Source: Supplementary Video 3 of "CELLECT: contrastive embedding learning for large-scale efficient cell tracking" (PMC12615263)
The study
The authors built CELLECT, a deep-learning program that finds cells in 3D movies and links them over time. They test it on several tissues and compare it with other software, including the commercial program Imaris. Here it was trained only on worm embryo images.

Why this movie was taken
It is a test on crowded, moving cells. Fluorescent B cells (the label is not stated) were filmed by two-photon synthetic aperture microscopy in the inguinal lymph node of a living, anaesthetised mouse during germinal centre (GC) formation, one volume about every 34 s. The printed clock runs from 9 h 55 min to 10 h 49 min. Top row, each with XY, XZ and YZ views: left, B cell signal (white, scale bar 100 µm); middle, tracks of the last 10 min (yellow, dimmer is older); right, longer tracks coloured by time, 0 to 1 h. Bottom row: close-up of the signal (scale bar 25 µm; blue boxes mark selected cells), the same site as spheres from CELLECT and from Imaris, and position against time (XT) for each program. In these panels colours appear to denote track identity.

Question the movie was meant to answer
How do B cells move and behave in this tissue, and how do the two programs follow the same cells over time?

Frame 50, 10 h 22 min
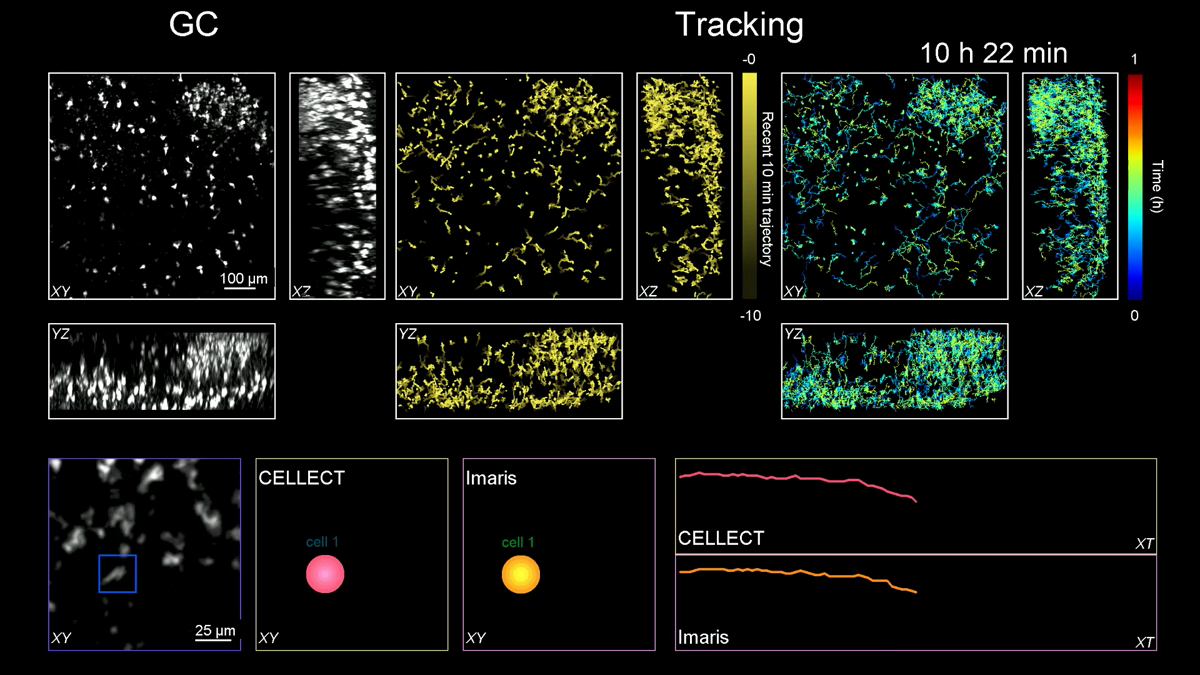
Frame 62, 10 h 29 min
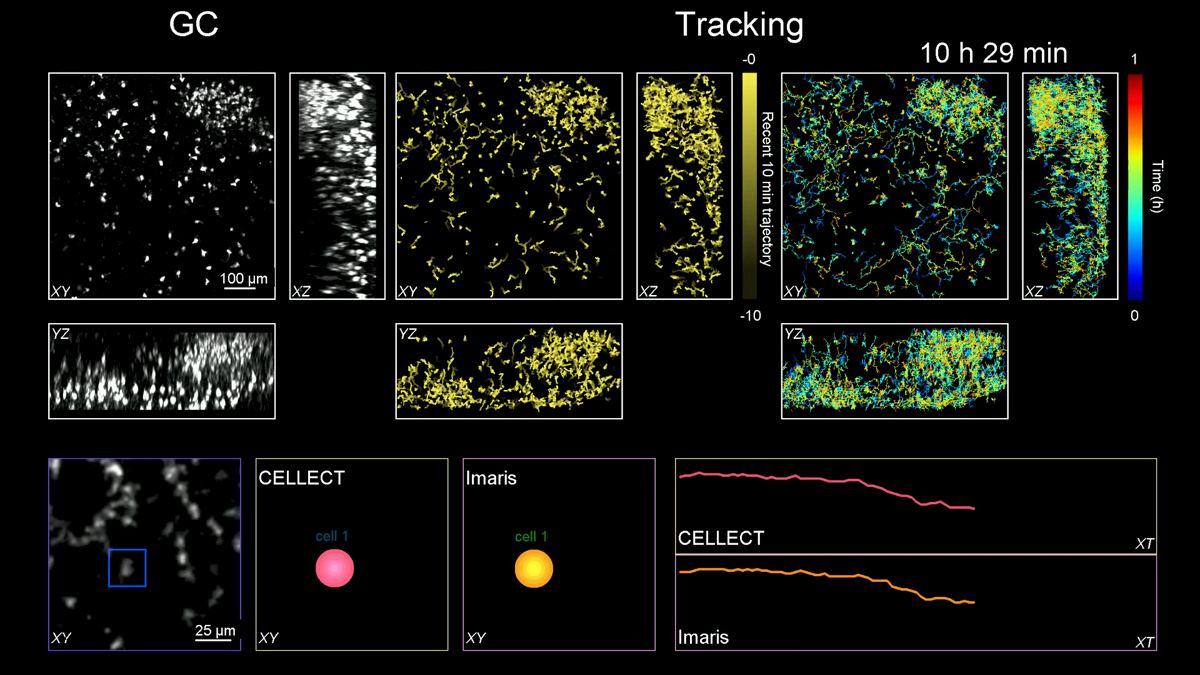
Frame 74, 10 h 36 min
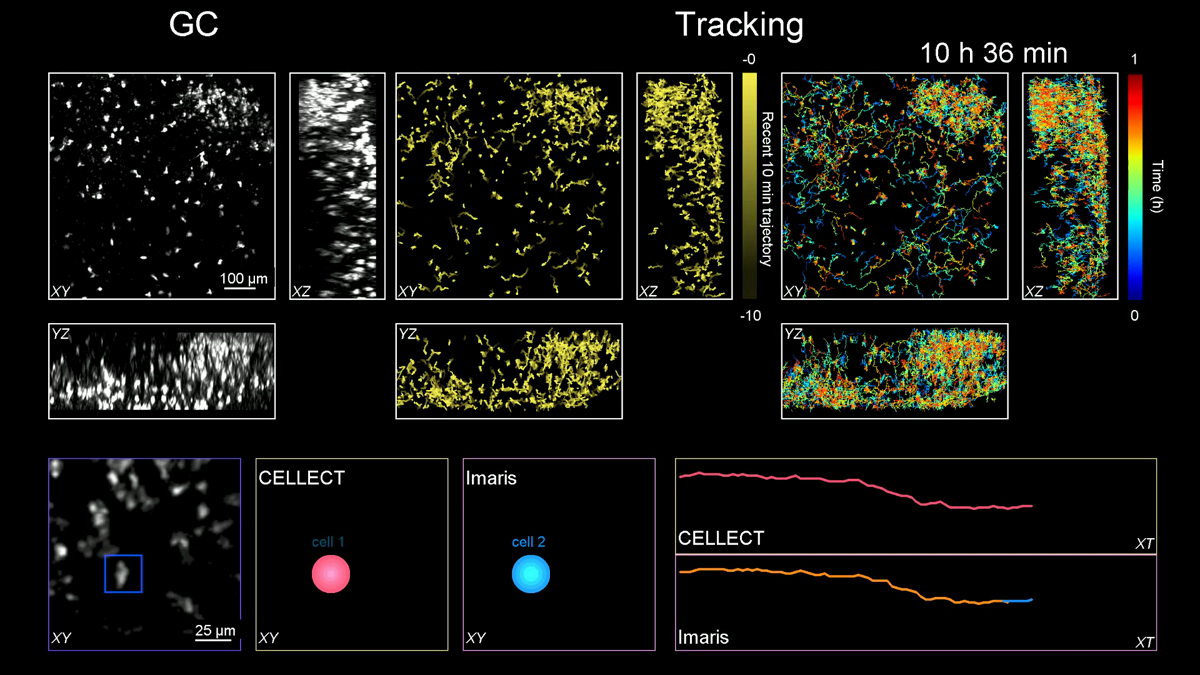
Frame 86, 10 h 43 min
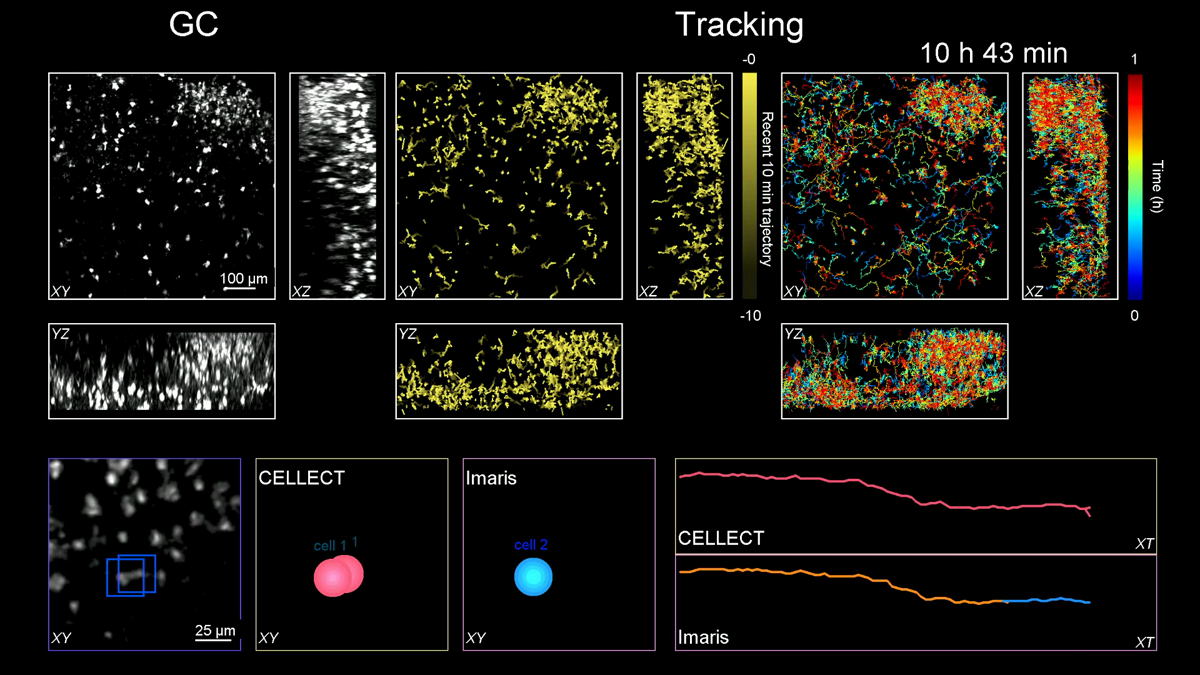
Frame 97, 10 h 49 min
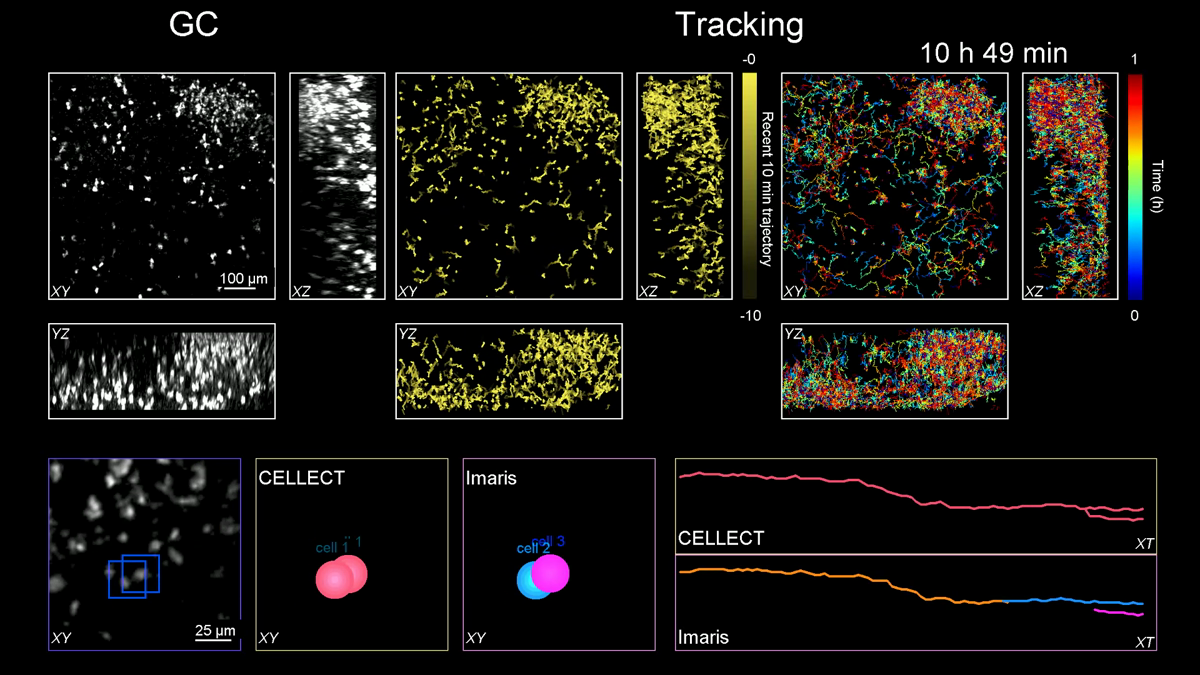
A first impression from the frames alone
Cell 1 becomes two-lobed twice about ten minutes apart, on axes roughly at right angles, before two bodies remain. Frames: two lobes 7-10 µm apart appear around 10 h 31-33 min, close into one elongated body by 10 h 36 min and round up near 10 h 38 min. Two lobes reappear on a nearly perpendicular axis by 10 h 42-43 min and stay as two bodies. Established: one mitosis normally gives one rounding and one split. Inference: (a) a squeeze through a gap, followed by an ordinary division; (b) a second B cell joins, circles cell 1 and later separates; (c) less likely, an early division attempt that regresses and repeats after the axis rotates. If (b) holds, both programs mislabel a transient cell pair. If (c) holds, the abortive first split would be unusual in live tissue.

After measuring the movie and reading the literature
Tracked B cell looks double twice before "dividing"
One B cell presented as dividing already looks double about eleven minutes before its recorded split; whether a second cell overlapped it or it only bent before dividing cannot be settled from the movie, and nothing shows a failed first division.

The test that would decide this case, counting bodies in the raw 3D volumes, cannot be run: the volumes are not deposited. What follows is one event in one cell.

The close-up shows a B cell offered as one cell dividing into two. The first reader saw it look double earlier, close, then look double again. The pixels support that order. In 9 of 9 frames from 65 to 73 there are two intensity peaks 7-10 µm apart on an axis of 70-90°. The body is compact in frames 77-83. From frame 85 two peaks reappear 11-14 µm apart at 9-27° and then separate. The axes differ by about 55-60°, not a right angle, and the first waist is shallow within a connected outline.

Two-lobed outlines are not rare here. This cell met the test in 5 of 62 earlier frames, and 22% of similar-sized component-frames did, many of them merged neighbours. But the run of nine comes with a sustained step in footprint, from about 100 to 129 µm².

Supplementary Fig. 16c appears to show the same cell: 13 panels match by eye at five-frame steps, although the printed times disagree by about 1.5 h. Its depth view shows two stacked maxima in panel 11, when XY looks compact, but only in 1 of 4 panels before the split. Imaris draws two objects, in 1 of 8 frames. So the 'rounding' is not shown to be a sphere, and a second body is hinted at rather than shown.

I ran a size test. Just after the split the bodies measure 62-84 µm² each, as equal division of the earlier body would give, and the signal is roughly conserved; by frames 95-97 they are unequal, 49-61 against 82-89. This does not choose between readings.

I put a second cell overlapping in depth at about 45%, and a bending cell that then divided normally at about 40%. No neighbour is seen arriving in XY, and brightness is too variable to count cells. A failed cleavage that repeats on a new axis is least supported (about 4%): no nuclear marker, no rounding beforehand, a shallow waist.

The paper calls the event a division and, in the passages read, does not discuss the earlier stage. That temporarily merged lymphocytes create false divisions is already stated for cultured B cells (PMC3880260). If the overlap reading holds, this one example would be a false division; that is untested and says nothing about the paper's other divisions.

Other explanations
1. One motile cell bends or squeezes (frames 65-73), then divides normally (reader's a), about 40%. For: two-lobed in 5 of 62 earlier frames; two-lobed outlines common in the panel; body stays connected in XY; an arm grows out continuously over 79-85; footprints after the split (about 62-84 µm² each, frames 85-88) match equal division of a 126 µm² body (about 79 each if volume halves), and summed signal is roughly conserved. Against: 9 consecutive two-lobed frames, a sustained step in footprint, compact phase of only about 4 min, unequal bodies by frames 95-97. 
2. One division begun by frame 65, daughters staying together and turning through depth before parting, about 7%. For: near-equal lobes at frames 70-72, Imaris's two objects at 69. Against: cell elongated, not round, in 58-64. 
3. Abortive first cleavage, axis turn, second cleavage (reader's c), about 4%. For: the order of shapes. Against: no DNA or spindle marker, shallow first waist, no rounding beforehand, and two depth maxima in 1 compact-phase panel. 
4. Projection or rendering artefact, or an unrelated neighbour crossing at the end only, about 4%. Against: lobes are threshold-independent and visible in the printed figure.

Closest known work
Nearest: PMC3880260 (opened), B lymphocytes tracked in culture. Same: cells temporarily combined as one track and then separating give a false division. Differs: in vitro, 5 min interval, not this cell. 
PMC12615263 (opened; source): same cell and split, called a division; the first two-lobed stage is drawn in Supp. Fig. 16c but not discussed. 
PMC4274116 (opened): L-cell fibroblasts stay rounded on average 32 min before division. Only a loose timing guide; B cells in tissue may differ. 
PMC5165234 (opened): germinal centre review and model; no two-stage splitting in the passages read. 
PMC6414452 (not opened; abstract): germinal centre B cells are highly motile. 
No search hit described a repeated or reversed split in lymphocytes in vivo. Left as new: only the remark that this one published example has an undiscussed two-lobed stage.

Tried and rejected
Brightness doubling (about 12 to 24) as proof of a joining cell: rejected, since signal reached about 19 earlier. Body size after the split as a test of division against overlap: run and not decisive; early sizes fit equal division, late sizes are unequal. Top-row XZ/YZ views: too crowded. Clock match to Fig. 16c: fails by about 1.5 h. First box-based segmentation crashed; replaced by a centroid follower with box pixels filled in. The panel base rate includes merged neighbours, so it is an upper bound for single cells.

